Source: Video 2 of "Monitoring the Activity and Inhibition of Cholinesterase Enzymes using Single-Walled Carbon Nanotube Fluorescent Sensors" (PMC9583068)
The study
The authors wrap single-walled carbon nanotubes in short DNA strands and test whether their near-infrared fluorescence can be used to follow cholinesterase enzymes, which split the substrate acetylthiocholine into thiocholine and acetic acid.

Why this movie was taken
To try to image enzyme activity directly. There are no cells. (GT)15-DNA-coated nanotubes are stuck to a poly-lysine-coated glass coverslip under buffer (PBS) containing 450 µM acetylthiocholine; 5 µL of diluted butyrylcholinesterase (BChE) is then spiked into the well. The enzyme concentration in this file, and the frame of addition, are not stated. Single greyscale panel: the signal is the nanotubes' own near-infrared emission (above 900 nm, excited at 730 nm), taken with a 100× objective in HiLo (inclined light sheet) mode. Acquired at 2 frames per second, 200 ms exposure; playback timing in the file may differ. No clock or scale bar is visible in the frames supplied.

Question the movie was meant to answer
Does the fluorescence of the surface-bound nanotubes change when the enzyme is added in the presence of its substrate, and if so how, how fast and where in the field?

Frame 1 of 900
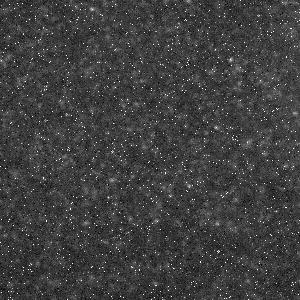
The system is a cell-free enzyme reaction read out by nanotubes at a glass surface. Butyrylcholinesterase is a serine hydrolase: its active-site serine takes the acetyl group from acetylthiocholine, releasing thiocholine, and water then frees the enzyme by releasing acetic acid. Each enzyme molecule can therefore make many thiocholines. The nanotubes emit through excitons that travel along the carbon wall and are lost at defects, oxidised sites or adsorbed quenchers, so chemistry at the DNA-coated surface alters their brightness. In other work, dithiothreitol and cysteine brighten DNA-wrapped nanotubes by passivating quenching defects [PMC5099295]. (GT)15-coated nanotubes are reported to brighten with thiocholine but hardly with substrate, enzyme, acetic acid or cysteine [PMC11129355]. Thiocholine is thus the likely signal, though a general thiol effect may not fully explain it. The experiment asks whether enzyme turnover can be read this way. Product made anywhere in the well can diffuse to the sensors, so a response need not mark an enzyme's position.

At this moment the sensors emit weakly: soft, blurred spots, a few brighter than the rest, lie scattered across the coverslip, consistent with nanotubes held by poly-lysine. The many sharp single-pixel points are probably detector noise and should not be counted as nanotubes. This looks like a resting baseline with substrate present, but one frame cannot show whether enzyme has arrived.

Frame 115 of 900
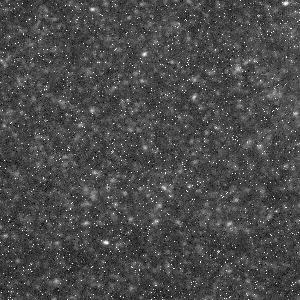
The sensors have begun to brighten. The field holds a flat baseline until about frame 60, then climbs from about frame 65 (33 s if the file keeps every acquired frame). By frame 115 its mean signal is roughly 20% above baseline; about half the nanotube spots have clearly gained and almost none has lost. This fits thiocholine building up in solution after enzyme addition. All parts of the field start within about 5 s of each other, as expected for a small thiol that crosses such a distance within seconds, so the rise follows turnover and mixing in the well and does not map where enzymes sit.

The response is uneven: a few spots that were dim or undetectable become among the brightest by frames 96 to 115, while one bright early spot is gone by frame 20, before the rise. Some tubes may start more heavily quenched, but landing or detachment of tubes could look the same. The spots keep their width and position through the onset, so a focus shift at the spike is an unlikely cause. Nothing here identifies the brightening agent.

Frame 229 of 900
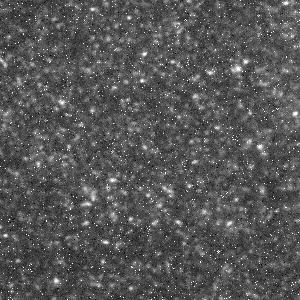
The nanotube population keeps brightening, so the response that began earlier is still progressing. The field's mean signal goes from about 20% to 39% above baseline between frames 115 and 229, about 57 s if the file keeps every acquired frame, with no front crossing it. Nearly two thirds of the spots gain and very few lose. Many rise at fixed positions, including a cluster and an elongated spot near it in the lower left and a close pair in the upper right. Attached sensors responding in place therefore explain most of the change better than new tubes landing.

This fits continued acetylthiocholine hydrolysis. In the companion recording, where thiocholine itself is added, the field completes most of its rise within about 30 frames. The nanotube response is therefore fast, and the slow climb here probably follows the build-up of thiocholine, either by relieving quenching at defects or by rearranging the DNA coat.

One tube in the lower left that brightened early dips around frame 215 and has partly recovered by frame 229. Spot widths change little, so sharper focus is not the source of the gain.

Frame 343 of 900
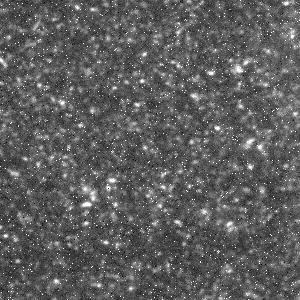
The nanotube population is still brightening but has entered a slower phase. Between frames 229 and 343 the field's mean signal rises from about 39% to 49% above baseline, roughly half the previous rate, and about half the spots gain while one in eleven loses. If enzyme turnover continues, part of the slowing may come from sensors filling their thiol-responsive sites: related T30-DNA nanotubes reach half response near 14 µM thiocholine [PMC13262247], far below the 450 µM substrate. Substrate depletion or loss of enzyme activity would also slow the rise, and brightness alone cannot separate these.

The most informative change is in a neighbouring pair at centre right. One tube, the dimmer at frame 229, brightens from about frame 286 into an elongated spot and leads by frame 343, while its neighbour dips near frame 305 and largely recovers. Thiocholine should be nearly uniform over such a short distance, so this difference probably reflects each tube's defects, DNA coverage or attachment, not local enzyme activity. A tube just below the pair brightens from about frame 300 and stays bright, whereas one at the right edge holds until about frame 330, then weakens. Tilting or reversible adsorption remains possible alongside the chemistry.

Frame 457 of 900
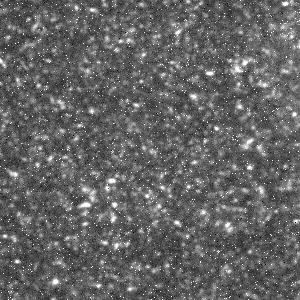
The nanotube population keeps brightening at almost the pace of the previous interval. From frame 343 to 457, about 57 s if no frames were dropped, the field's mean signal rises from about 49% to 59% above baseline, and the sensors have not reached a plateau. About 43% of the spots gain and 13% lose. The movement of the average in one direction fits thiocholine still accumulating, so BChE is probably still turning over substrate and the sensors can still report more product.

Individual tubes fluctuate around that rising average. One near the centre brightens by frame 362, stays bright through about frame 430, then fades by frame 457, while another below the lower-left cluster brightens, weakens and recovers. Parts of that cluster dim while the adjacent elongated tube stays strong. Such reversals fit quenchers binding and leaving, or loosely held segments moving through the thin focal layer, better than steady product accumulation. They weaken my earlier use of single-tube changes, including the centre-right pair, as evidence of fixed differences in defects or DNA coverage.

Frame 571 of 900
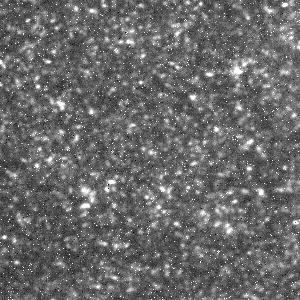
The nanotube population continues its slow rise: the field's mean signal goes from about 59% to 68% above baseline between frames 457 and 571. The sensors therefore still fit a growing thiocholine pool. More tubes now go against the trend, with 39% of spots gaining and 22% losing. The brightest tubes are clipped at the top of the display, so further gains in them would be hidden.

Individual tubes keep switching. The elongated tube beside the lower-left cluster, which I had called steady, flickers between about frames 515 and 557: it repeatedly drops to half its brightness or less, is fully bright at frame 551, faint at 553, and steadily bright again by 559. The cluster touching it, stronger from about frame 514, does not fade in step, so focus jitter or lamp flicker cannot explain this. A quencher binding and leaving, or one loose segment moving in the thin light sheet, is more likely. Another tube near the lower-left corner fades by frame 515, partly returns near frame 540, and is dark again by about frame 565. These local changes do not look like a shared thiocholine signal, so the population average is the safer readout of enzyme activity.

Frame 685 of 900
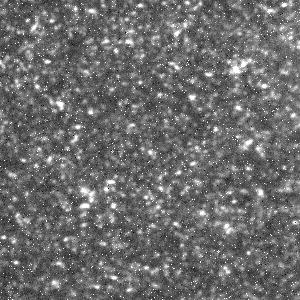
The nanotube population is still gaining but clearly more slowly: the field's mean signal goes from about 68% to 72% above baseline between frames 571 and 685, roughly two thirds of the previous rate. The flattening fits sensors approaching saturation, substrate running down or BChE losing activity. Saturation can set in with much substrate left, so the slowing is not evidence that the enzyme has stopped. Photobleaching or loss of tubes from the poly-lysine is not outpacing the response.

The elongated tube beside the lower-left cluster stays bright throughout, so its flickering was a passing episode in a lasting emitter. Near the lower-left corner, a dark site lights up again at about frame 614 and is flickering but mostly bright afterwards. It lies at the position of the tube that went dark in the last interval, so the same attached tube has probably recovered from a quenched or tilted state; a newcomer landing there is less likely. One member of a close pair below the lower-left cluster weakens. These changes are local and opposed, unlike the response to a shared, diffusing product.

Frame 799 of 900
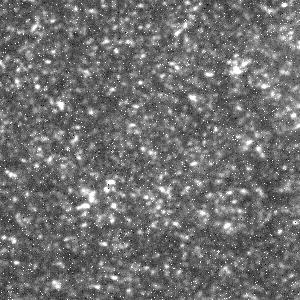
The nanotube population now levels off. The field's mean signal creeps from about 72% to 77% above baseline between frames 685 and 799, and a change of slope near frame 720 (360 s if no frames were dropped) marks the end of the measurable rise. The sensors have probably reached their limit or a stable thiocholine level; they cannot say whether BChE is still working.

In the centre-right pair, the elongated tube peaks around frames 742 to 761 and then loses about a fifth of its signal by frame 799, mainly from one end, while its neighbour hardly changes and remains the weaker of the two. A partial loss along one tube fits local quenching or a tilting segment, perhaps within one bundle.

The elongated tube beside the lower-left cluster shows a slanting extension from about frame 742, probably because an adjoining segment or tube has come into focus or lost a quencher. A bright tube at lower right drops after frame 761, whereas one near the left edge below the middle strengthens and stays bright. These changes remain local and opposed.

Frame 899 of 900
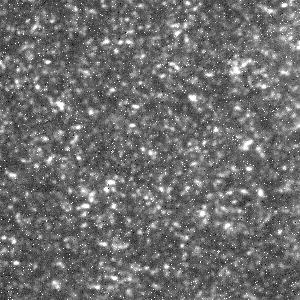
The nanotube population ends on a plateau reached only late: its mean signal has been essentially flat since about frame 720 (roughly 90 s if no frames were dropped), near 75% above baseline on this display. The sensors have probably reached their limit or a stable product level, so they no longer report whether BChE is active.

Individual tubes still change in opposite directions. Much of the lower-left cluster dims near frame 850 and partly recovers by the end, while the elongated tube beside it persists. In the centre-right pair the elongated tube regains what it had lost and remains the brighter member. Of two tubes below that pair, one recovers from its recent drop and the other strengthens. Local quenching or tilting explains these changes better than shared thiocholine.

Overall, the sensors brightened across the field over about five and a half minutes, fast at first and then ever more slowly, without a front. Thiocholine added directly brightens such a surface within about 30 frames, so this slow course fits product made gradually by BChE. Attributing it firmly still needs enzyme-only, substrate-only and inhibited-enzyme runs on the same surface.

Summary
Butyrylcholinesterase takes the acetyl group from acetylthiocholine on its active-site serine, releases thiocholine, and is regenerated by water, so each enzyme can make many product molecules. Thiocholine probably brightens the DNA-coated nanotubes by relieving quenching at defects or rearranging the DNA; the movie does not show this chemistry.

Assuming 2 frames per second, the nanotubes stay at a flat baseline until about frame 60 (30 s), then brighten from about frame 65 (33 s). The mean field signal, on this display, is 20% above baseline at frame 115, 39% at 229, 49% at 343, 59% at 457, 68% at 571 and 72% at 685. Half of the gain is reached near frame 220 (110 s), but the rise keeps slowing until about frame 720 (360 s), where a true plateau begins and lasts to the end near 75%. Individual tubes meanwhile keep changing in opposite directions.

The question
Largely answered for the response, not for its cause. The surface-bound nanotubes brighten: about 93% of the spots measured end brighter than they began. All parts of the field start within about 5 s of each other and show no front, as expected if a shared, diffusing product reaches all sensors. The response therefore does not locate single enzymes.

The pace points to enzyme turnover. When thiocholine itself is added in the companion recording, the field goes from 10% to 90% of its rise in about 30 frames and then stays flat; here the same step takes about 480 frames. The nanotube reaction is fast, so the slow climb probably follows product accumulation. Spot width stays nearly constant and the whole-field mean rises, so refocusing is not the main cause. (GT)15-nanotubes are reported to respond little to enzyme, substrate or acetic acid [PMC11129355], which argues against protein adsorption and acidification. The addition time is unknown, so the delay cannot be measured, and enzyme-only, buffer-spike and inhibited-enzyme runs on this surface are still needed.

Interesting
1. Attached tubes switch reversibly. The elongated emitter beside the lower-left cluster flickers between about frames 515 and 557, dropping to half its brightness or less and returning within a frame or two, while its neighbour does not fade in step. A tube near the lower-left corner goes dark near frame 565 and lights up at the same site near 614. Tubes fluctuate about as much in the flat phase of the thiocholine recording, so this is probably not specific to the enzyme. Confidence is good that emitters recover, low on cause: a quencher may leave or a segment may tilt. Imaging fully immobilised tubes in several focal planes would separate these.

2. Neighbouring tubes respond differently. In the centre-right pair, the tube that is weaker at frame 229 leads by frame 343 and stays ahead to the end, although thiocholine should be nearly uniform over that distance. Broad differences between single nanotube sensors are also known from repeated thiocholine exposures [PMC13262247]. Defects, DNA coverage or bundling may set each response; single-tube spectra and repeated doses would test it.

3. What sets the late plateau is open. Related T30-DNA nanotubes reach half response near 14 µM thiocholine [PMC13262247], so sensors could saturate with most of the 450 µM substrate unspent. Substrate depletion or loss of enzyme activity would look the same. Adding thiocholine at the end would show whether the sensors have room left; fresh substrate would show whether the enzyme is active.

